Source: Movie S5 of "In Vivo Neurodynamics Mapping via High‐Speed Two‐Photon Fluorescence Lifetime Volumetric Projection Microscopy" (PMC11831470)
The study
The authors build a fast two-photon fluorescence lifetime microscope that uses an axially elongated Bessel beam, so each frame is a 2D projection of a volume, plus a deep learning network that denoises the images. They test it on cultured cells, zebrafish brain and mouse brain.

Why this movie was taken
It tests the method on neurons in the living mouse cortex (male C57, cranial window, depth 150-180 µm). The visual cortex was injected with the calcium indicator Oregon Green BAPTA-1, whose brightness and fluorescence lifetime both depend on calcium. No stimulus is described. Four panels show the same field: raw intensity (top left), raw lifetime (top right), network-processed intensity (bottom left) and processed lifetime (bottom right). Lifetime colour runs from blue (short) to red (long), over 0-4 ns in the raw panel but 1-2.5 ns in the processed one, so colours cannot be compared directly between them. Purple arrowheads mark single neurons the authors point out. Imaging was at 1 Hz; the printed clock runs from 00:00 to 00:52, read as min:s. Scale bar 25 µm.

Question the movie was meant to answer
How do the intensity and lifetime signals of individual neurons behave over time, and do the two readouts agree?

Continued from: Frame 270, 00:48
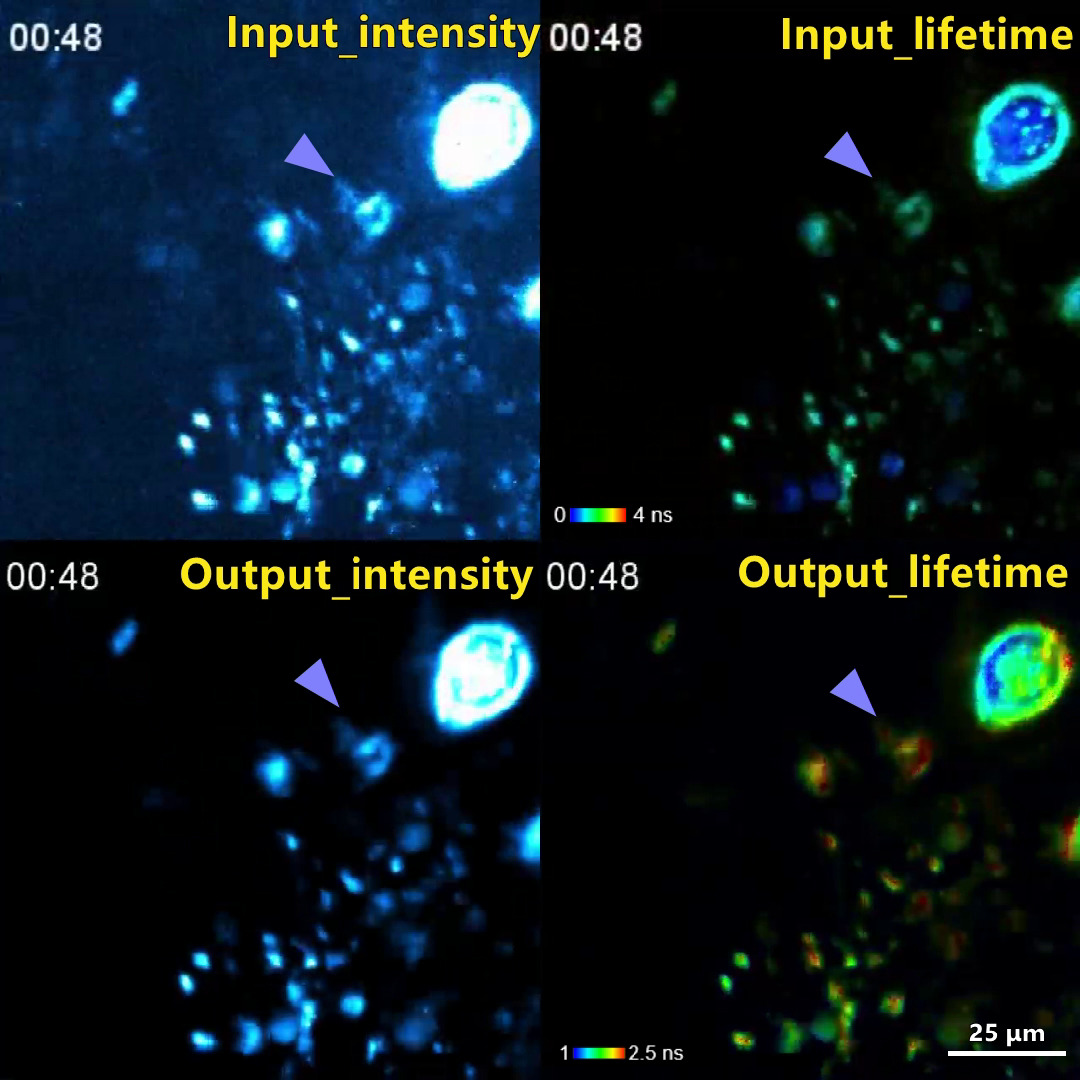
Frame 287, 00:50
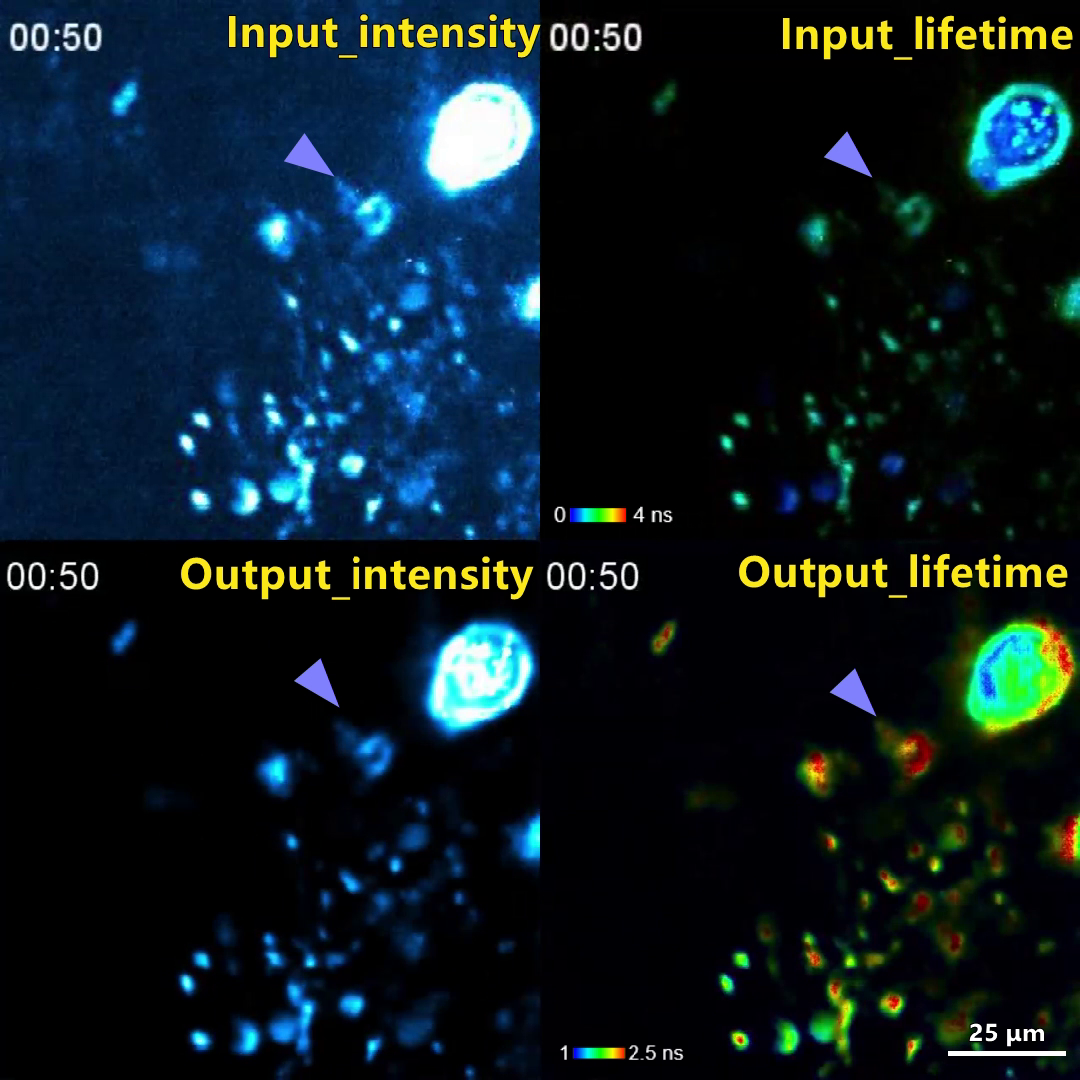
The large soma beyond the arrowed neuron broadens by about 1-2 µm at its lower end from 00:49, and a short-lifetime patch at that pole, small in earlier samples, enlarges and breaks into the rim in the raw map. Slow drift may bring in more of the cell body or the base of a process, since the rest of the outline nearly holds still; local swelling would look similar. This patch lies where cytoplasm was expected, so short lifetime alone no longer identifies the nucleus as securely as I suggested. Very bright dye signal may distort the lifetime measurement here, but the core already read short near 00:21-00:25, when it was dimmer than the rim, so brightness alone does not explain it. The longer-lifetime specks in the core remain unexplained.

The arrowed neuron's processed lifetime lengthens sharply at 00:50, but so do those of its neighbour, the edge cell and many beads. Raw rim brightness and lifetime show no matching rise, so shared calcium entry remains unsupported.

The mobile short-lifetime patch becomes half-moon-shaped with little displacement. A turning or deforming blood cell could do this, but partial sampling could too.

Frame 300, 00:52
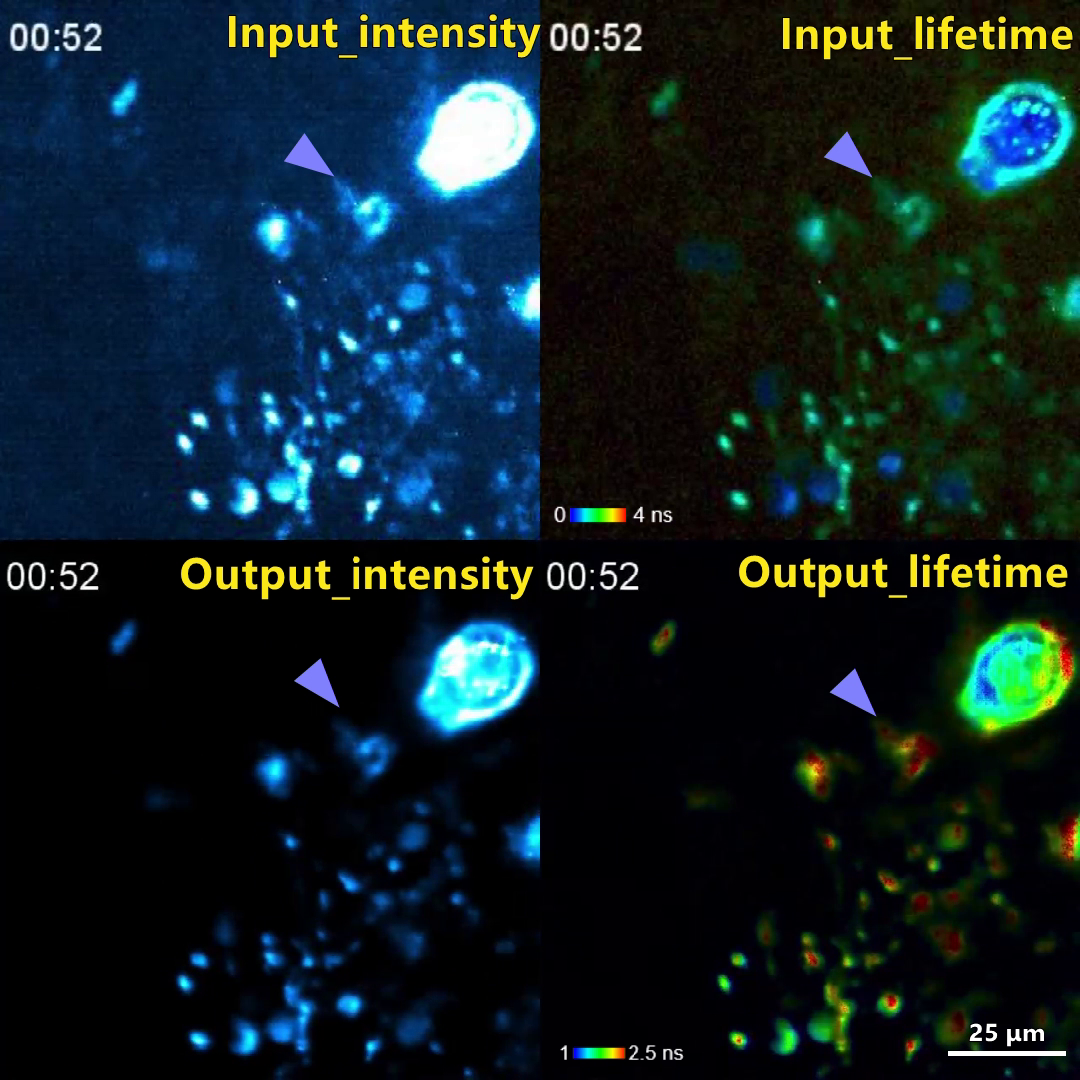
The large soma beyond the arrowed neuron extends about 2 µm farther at its lower end by 00:52 and becomes teardrop-shaped, now roughly 28 by 21 µm. The rest of its outline nearly holds, which fits drift bringing in the base of a process, perhaps a dendrite, although the other cells show no comparable change and swelling cannot be excluded. The short-lifetime patch runs into this taper, so short lifetime is not confined to the nucleus. The longer-lifetime specks rearrange within seconds, which favours detector saturation or noise over fixed nuclear substructure.

When the raw lifetime background lifts at 00:52, the isolated patch beyond the neighbour and several rounded patches among the beads also read short. They were already faintly present in intensity, so my count of four was too low. The half-moon patch now shows weak signal on its missing side, favouring uneven sampling over a deforming blood cell.

The arrowed neuron's processed lifetime eases at 00:51 along with its neighbour's and the edge cell's, without any raw brightness change. Over 52 seconds, no cell shows a convincing calcium transient in both readouts. The arrowed cell's processed lifetime has instead climbed slowly, from about 1.8 to 2.3 ns, in parallel with other cells and with only a small rise in its raw lifetime.

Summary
Oregon Green BAPTA-1 becomes brighter and longer-lived as it binds calcium, so a firing neuron should raise both readouts together. Over 52 s no cell convincingly does so. Tissue drift and a change of imaging depth probably dominate the early changes. The arrowed soma brightens at 00:00-00:06, then becomes a cytoplasmic ring around a probable nucleus from 00:09-00:13. The cortex jolts about 3 µm at 00:25-00:26, after which the ring is dimmer and less closed, and a lobe, perhaps a dendrite, is clear by 00:30. Beaded processes appear from about 00:10, and rounded short-lifetime patches by 00:13.

The large soma beyond the arrowed neuron emerges from a small spot, reaches about 12 by 14 µm by 00:20 and ends as a teardrop of roughly 28 by 21 µm. After 00:30 its outline more than doubles in area while the arrowed cell and its neighbour keep their positions and sizes. Swelling is therefore a serious alternative to drift for this cell.

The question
The movie answers partly. The authors' caption calls this spontaneous calcium dynamics and says the arrowheads mark calcium fluctuations in single neurons, but the two readouts often disagree. Processed lifetime climbs slowly in the arrowed neuron (about 1.8 to 2.3 ns), its neighbour and the edge cell, mostly in the first half. The arrowed cell's raw lifetime rises by only about 0.2 ns, and its raw brightness has no net gain. A slow shared calcium rise, background mixing or processing could each contribute. Faster swings in processed lifetime tend to occur in several cells together. The arrowed neuron's best matches, at 00:25 and 00:27, lack a clear raw lifetime rise. Without a stimulus, voltage recording or stable depth, the movie cannot show whether the readouts agree during real activity, or that the neurons were silent.

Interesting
First, the large soma may hold abundant dye in its nucleus, or may be swelling through injury or overloading. Its core already read short at 00:21-00:25 while dimmer than its rim, so detector saturation cannot be the whole cause, though it may deepen the later shortening; confidence is moderate to low. Imaging at lower laser power, with depth stacks, a nuclear label and a viability dye, would separate these.

Second, rounded patches about 5-7 µm wide keep short raw lifetimes to the end. I am fairly confident they are real, but unsure whether they are blood cells, autofluorescent bodies or low-calcium cells. One of them moves repeatedly, stepping at 00:36, 00:43-00:44 and 00:48, for a net displacement of about 11 µm, while its companions stay nearly still. A vessel dye, spectral imaging and an unloaded control would test this.

Third, the beads align with fine strands at 00:32-00:33 and again near 00:40. They could be axonal varicosities, cross-cut dendrites, or neurites beaded by injury; I am moderately sure that some belong to neurites. In injured cortex, terminal depolarization swells neurons and beads dendrites within seconds (PMC3137632), so beading and a swelling soma together would fit damage, which this movie does not establish. Sparse labelling with a structural protein and repeated depth stacks would distinguish normal varicosities from beading that develops over time.

